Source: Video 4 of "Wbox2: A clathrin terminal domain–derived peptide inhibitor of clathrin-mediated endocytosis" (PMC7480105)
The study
The authors overexpress N-terminal fragments of the clathrin heavy chain in cultured human ARPE (ARPE19) cells and test what this does to clathrin-mediated endocytosis. The fragment used here, TDD, consists of the terminal domain, which binds the adaptor AP2 and other endocytic proteins, plus the ankle and distal leg.

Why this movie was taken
It is the TDD-expressing half of a pair; the other movie shows control cells in which 100 ng/ml tetracycline keeps TDD off. Here cells were infected with adenoviruses encoding TDD and the transactivator tTA and kept without tetracycline, so TDD is expressed. The cells stably express the AP2 α subunit tagged with eGFP, shown in greyscale; brighter means more AP2 close to the coverslip. Single panel, live TIRF microscopy (penetration depth about 80 nm, 60x objective), 1 frame per second for 7.5 min, 450 frames; playback is accelerated 50-fold. No clock or scale bar is printed.

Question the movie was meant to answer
How do AP2-labelled structures at the plasma membrane behave over time when TDD is expressed?

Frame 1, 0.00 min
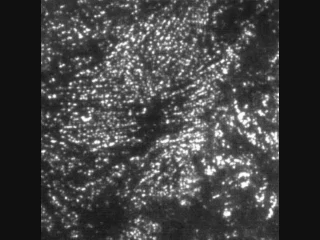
The basal membrane of these ARPE cells is crowded with AP2 assemblies, the sites where clathrin-coated pits are built. AP2 normally binds PI(4,5)P2 and cargo receptors, then recruits clathrin, whose terminal domains contact AP2 and other endocytic proteins as the lattice curves. Dynamin cuts the neck and the coat is shed, so in other cells a productive AP2 spot typically appears, brightens and vanishes within about one to two minutes. TDD carries the terminal domain, ankle and distal leg but lacks the proximal leg and the hub that joins three heavy chains, so it could occupy adaptor sites and compete with full-length clathrin without building a lattice. The test is whether AP2 sites still form, mature and leave.

At this moment AP2 is clearly still recruited: the central spread cell carries hundreds of discrete, diffraction-limited puncta, many in parallel rows, probably because stress fibres or adhesions confine where pits can form. Toward the neighbouring cells on one side, AP2 also gathers into larger, brighter, irregular patches, which could be flat clathrin plaques or several pits too close to resolve. Expression of TDD may also differ between cells. The dark gaps have little AP2 or membrane lifted beyond the TIRF field. A single frame cannot separate newly formed pits from stalled ones; that depends on how long each spot persists.

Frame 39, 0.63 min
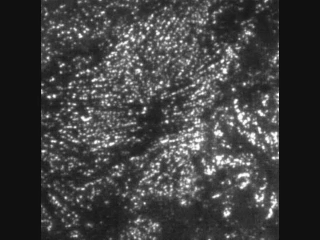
Most AP2 assemblies have held their place on the membrane for these 38 seconds, with no wave of loss or new assembly. The large irregular patches toward the neighbouring cells keep nearly the same outlines, as does the hook-shaped cluster in the central cell, though it looks slightly thinner. Many bright puncta in the rows can also be matched one to one, so these coats are anchored rather than drifting. Among the smaller, dimmer puncta in the crowded areas, some fade or brighten individually, so AP2 exchange or some pit turnover may continue there, but spots this dense are hard to follow.

The stability is unusual for these cells: over 30 seconds only about one in twenty of the well-separated puncta is lost here, whereas in the companion movie with TDD switched off about three in ten go. That points to slowed maturation or release, although long-lived plaques also occur in untreated cells and the interval is shorter than one full normal cycle. The slight dimming of the central cell falls in the first few seconds and then nearly stops, so it says little about AP2 loss.

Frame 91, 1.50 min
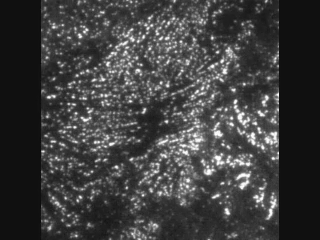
Most of the larger AP2 assemblies are not leaving the membrane: after 90 seconds of recording, the short bar and the beaded chains toward the neighbouring cells still sit where they began, and the two halves of the curved patch are now bridged on one side into a single C. These sites have lasted about as long as many normal pits, so the case for stalled or plaque-like coats is stronger, though untreated cells can also hold plaques this long. If TDD occupies AP2 and other endocytic partners, full-length clathrin may fail to drive these coats to curvature and scission. AP2 molecules could still exchange within a site that looks fixed.

The membrane is not frozen, however. One compact bright assembly in the patch-rich area has been shrinking since the start and has now lost roughly two fifths of its AP2, while its neighbours have not dimmed with it. The short bar meanwhile has brightened. The hook-shaped cluster in the central cell has thinned but stays one connected strand, with AP2 trimmed from it rather than the site breaking up. In the crowded lobe, the puncta rearrange locally and small gaps open between them, through AP2 loss, pit turnover or slight movement of the membrane in the shallow TIRF field.

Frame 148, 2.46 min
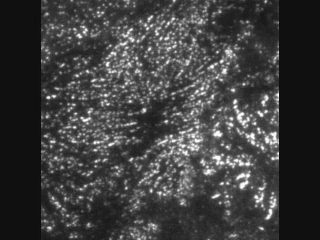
AP2 assemblies can still disassemble in these cells, but most of the large ones do not. Near the bottom of the patch-rich area, the compact assembly that has been shrinking since the start splits into two small spots about twenty seconds into this interval. The pair then dims over the next half minute or so and only faint remnants are left by 2.46 min. The whole decline has taken more than two minutes and is confined to this site, so bleaching is unlikely and so is a single vesicle leaving in one step. A plaque losing its coat piece by piece, several pits departing in turn, or membrane slowly lifting out of the TIRF field would all fit; AP2 alone cannot tell these apart.

Nearby, the curved patch, the short bar and the beaded chain persist. They have now lasted almost two and a half minutes, beyond the usual life of a productive pit, although the curved patch's arc has become more beaded, so AP2 is probably still rearranging within it. This fits impaired maturation under TDD, but untreated cells' plaques can also live this long.

At one edge of the crowded lobe, the discrete puncta give way to a hazier, dimmer signal, the largest local AP2 loss of this interval, perhaps from AP2 dispersing or the membrane lifting.

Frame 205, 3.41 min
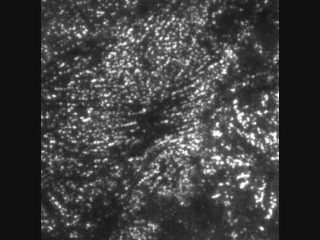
The large AP2 assemblies have now outlasted most productive pits by a wide margin: the short bar, the beaded chain and the compact bright cluster nearby keep their places at almost three and a half minutes. They are being remodelled in place, however. The arc of the curved patch straightens into a bar that is still bridged to the spot below it, and a cluster at the end of the neighbouring band has loosened from a nearly solid mass into separate beads. AP2 is probably exchanging or leaving from parts of these sites, as if several coats share one platform. If TDD is blocking full-length clathrin from adaptors, AP2 could keep reloading without the site finishing.

New AP2 assembly is also visible. A pair of small spots beside the curved patch gains about a fifth more signal, a single small punctum returns where the compact assembly had dispersed, and a few faint puncta appear just beyond it. Recruitment therefore still starts on membrane that has recently been cleared. In the crowded lobe the hazy edge persists, so local AP2 loss or membrane lifting there has not reversed. AP2 dynamics are slowed rather than abolished: in the companion movie with TDD off, only about one in ten separated puncta lasts four minutes at its place.

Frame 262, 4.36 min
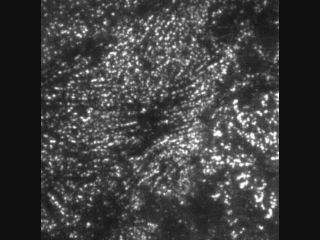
The long-lived AP2 assemblies still hold their ground after more than four minutes, well past a typical productive pit's lifetime, and new sites are being added among them. Beside the short bar a small cluster of puncta gains about a fifth more AP2, and toward the edge of the patch-rich area a faint group sharpens into a ring of distinct puncta. TDD therefore does not stop adaptor recruitment or site assembly. The compact cluster and beaded chain stay anchored, while the short bar becomes shorter and more bent. The two parts of the curved patch draw apart, leaving only a faint bridge, and a neighbouring hook-shaped chain becomes more continuous without gaining AP2 overall. AP2 is probably being lost and regained within persistent platforms, as expected if TDD hinders coat completion; plaques could behave the same way without it.

The crowded lobe changes differently. A diffuse AP2 haze beside its upper end develops a faint oblique border, and its lower hazy edge settles into a small ring of puncta. The border suggests a thin cell margin moving within the TIRF field, so some earlier rearrangement in this lobe may reflect membrane movement rather than coat turnover. The bright spot ending the lobe's long upper row dims, but many neighbouring puncta persist.

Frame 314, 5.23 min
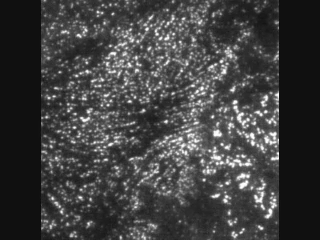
The stalled behaviour is not limited to large patches: in the central cell, many ordinary, pit-sized AP2 puncta also persist through these 52 seconds. A small hook-shaped cluster, the arch near the cell's upper edge and many neighbouring puncta can be matched in place throughout, changing mainly in brightness. Over about a minute roughly nine in ten well-separated puncta stay here, against about half in the companion movie with TDD off, so plaques alone do not explain the stability and slow maturation of individual coats becomes more plausible. A spot could still empty and refill at the same site.

The patch-rich area keeps building. The young cluster beside the short bar gains another fifth in AP2, and the puncta next to the site that dispersed earlier brighten by nearly half, so recruitment outpaces departure there.

Some AP2 loss continues. A straight row beside the dark central gap gradually dims and becomes more beaded, perhaps as AP2 leaves some coats along a shared track, though slight membrane lifting is possible. Toward the neighbouring cells, the hook-shaped chain becomes slightly more beaded with no net AP2 loss, while the compact cluster and short bar stay. In the crowded lobe, the small ring gives way to fine, hazy puncta, so that arrangement was transient.

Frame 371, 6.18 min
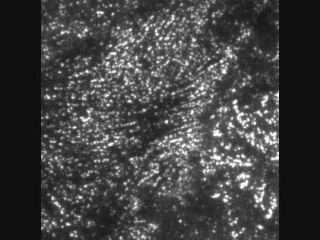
AP2 coats near one another are behaving differently, so the machinery is slowed unevenly rather than locked. In the dark central gap, where individual puncta are easiest to follow, one isolated pit-sized spot stays bright and fixed for all 57 seconds. Another, which began the interval with a short tail, keeps its bright head but loses the tail and becomes a round spot. Bleaching does not explain this, because the field as a whole brightens slightly. AP2 is probably leaving one side of that site while being retained at its core; local membrane height could also contribute. A few dim new puncta also become visible in the gap.

Toward the neighbouring cells, the short bar and beaded chain stay put beyond six minutes, and the young clusters beside the bar and at the edge hold the AP2 they gained, so sites that assemble under TDD then tend to stay. The compact cluster remains but loosens, probably losing AP2 from part of its platform. In the crowded lobe, one segment of a row brightens into a more continuous bar, suggesting that AP2 can still load, while the hazy lower edge dims and recedes, more like a membrane margin shifting in the TIRF field. Continued loading with slow departure fits TDD impairing maturation after adaptor recruitment, and separated puncta with TDD off are far shorter-lived.

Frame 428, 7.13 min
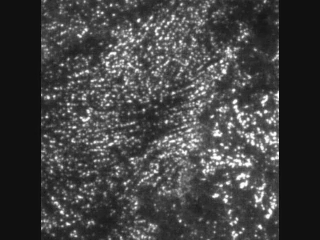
AP2 coats in these cells stay even where they lose some AP2. The isolated pit-sized spot in the dark central gap holds its full brightness for most of this interval, then gives up only about a tenth of it and remains clearly in place. The nearby spot that had shed its tail dims by about a fifth but also stays. Neither loss has the completeness expected of a coat departing, so partial AP2 exchange or a small change in membrane height is more likely than scission or abortive disassembly.

AP2 also redistributes within retained sites: the lobe's newly brightened bar falls back toward beads, while the central hook stays continuous with little net change. The reversal of the bar suggests reloading and loss at one persistent site, perhaps by new pits beside old ones. The haze along the lobe's lower edge strengthens slightly midway through the interval and then falls back, probably a brief change in membrane height.

Toward the neighbouring cells, the beaded chain and compact cluster survive beyond seven minutes, the short bar shrinks toward a rounder spot, and the clusters that assembled earlier keep their AP2. Overall, recruitment continues and sites persist, consistent with TDD impairing later maturation.

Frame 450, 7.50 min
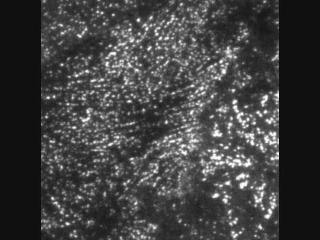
The AP2 machinery ends the recording much as it was: most coats stay put over these last 22 seconds, with no wave of release or assembly. Toward the neighbouring cells, the beaded chain, the compact cluster and the two remnants of the curved patch keep their places, so these platforms have lasted essentially the whole 7.5 minutes. In the central cell the arch near its upper edge, the hook and the isolated spot in the dark gap are all still present, with only small changes in brightness. The lower edge of the crowded lobe stays dim and hazy, so the puncta lost there early have not been rebuilt.

Twenty-two seconds of stability alone says little, but the whole record is clear. Of the well-separated puncta present at the start, nearly half have kept a spot at their place for all 7.5 minutes, against about one in twenty in the companion movie with TDD switched off. AP2 sites therefore still form yet rarely finish, as expected if TDD occupies partners that full-length clathrin needs. The two movies show different cells, so cell-to-cell differences remain possible. A lasting site may still hide AP2 exchange or repeated pits, and AP2 alone does not show scission.

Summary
AP2 links PI(4,5)P2 and cargo receptors to clathrin, whose terminal domain contacts AP2 and other coat partners; normally the coat then curves, is cut off and sheds its proteins within about one to two minutes. In these TDD-expressing cells AP2 still assembled on the basal membrane, as hundreds of puncta, many in rows, and as larger patches toward the neighbouring cells. Many sites outlasted a normal pit: the beaded chain, the compact cluster, the curved patch and the central hook lasted from 0.00 to 7.50 min. They were remodelled in place, the curved patch bridging into one by 1.50 min and drawing apart again by 4.36 min. New sites formed too: small clusters in the patch-rich area built up mainly from about 2.5 to 5.2 min and then stayed. Some AP2 was lost: one compact assembly eroded over more than two minutes, leaving remnants at 2.46 min, and one edge of the crowded lobe dimmed and turned hazy, mostly by 4.36 min. This fits TDD occupying partners that full-length clathrin needs, leaving recruitment intact but maturation slow, though the movie cannot show that binding.

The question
Largely answered for this pair of movies. With TDD expressed, AP2 structures stay in place for minutes, changing in brightness and shape more than they appear or vanish. Among well-separated puncta present at the start, about 85% kept a spot at their place for 1 min, about 73% for 2 min and nearly half for all 7.5 min. In the tetracycline control the figures are about 50%, 28% and 5%, so pit-sized coats are slowed as well as patches. The paper's clathrin light chain pair shows the same direction, with about 75% against 37% lasting 1 min. The light chain binds the proximal leg, which TDD lacks, so full-length clathrin probably still reaches these lasting sites. Dynamics are slowed rather than abolished, as the losses and new clusters show. These are single movies of different cells, the TDD cells look brighter and more crowded, and AP2 expression level alone can alter the amount of flat lattice (cited in PMC10225744). The movie does not show whether departing coats made vesicles, and a lasting site may hide refilling.

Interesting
1. Neighbouring cells carry larger AP2 patches, while the central cell carries mainly separate puncta, and the control field shows no such patches. TDD dose, AP2 level or adhesion could differ; flat clathrin lattices elsewhere sit at αvβ5 integrin adhesions (PMC10225744). The difference is clear, the cause a guess. Tagging TDD and measuring its level and AP2's against patch size in each cell, with an αvβ5 marker alongside, would test this.

2. AP2 puncta form parallel rows that largely persist. Rows also appear with clathrin under TDD but not in the AP2 control field, so they may build up when coats stop leaving sites laid out along stress fibres or adhesions. The rows are certain, the cause only plausible. Imaging actin and paxillin, then adding an actin or integrin inhibitor, would test it.

3. One assembly eroded piece by piece and a small punctum later returned to its place, while clusters close by assembled and stayed. One platform may host several pits, or a stalled coat may exchange AP2. I am fairly sure of the remodelling, less of refilling, since membrane height also affects TIRF signal. FRAP of AP2, clathrin and dynamin imaging with a membrane marker, and correlative electron microscopy would separate these.

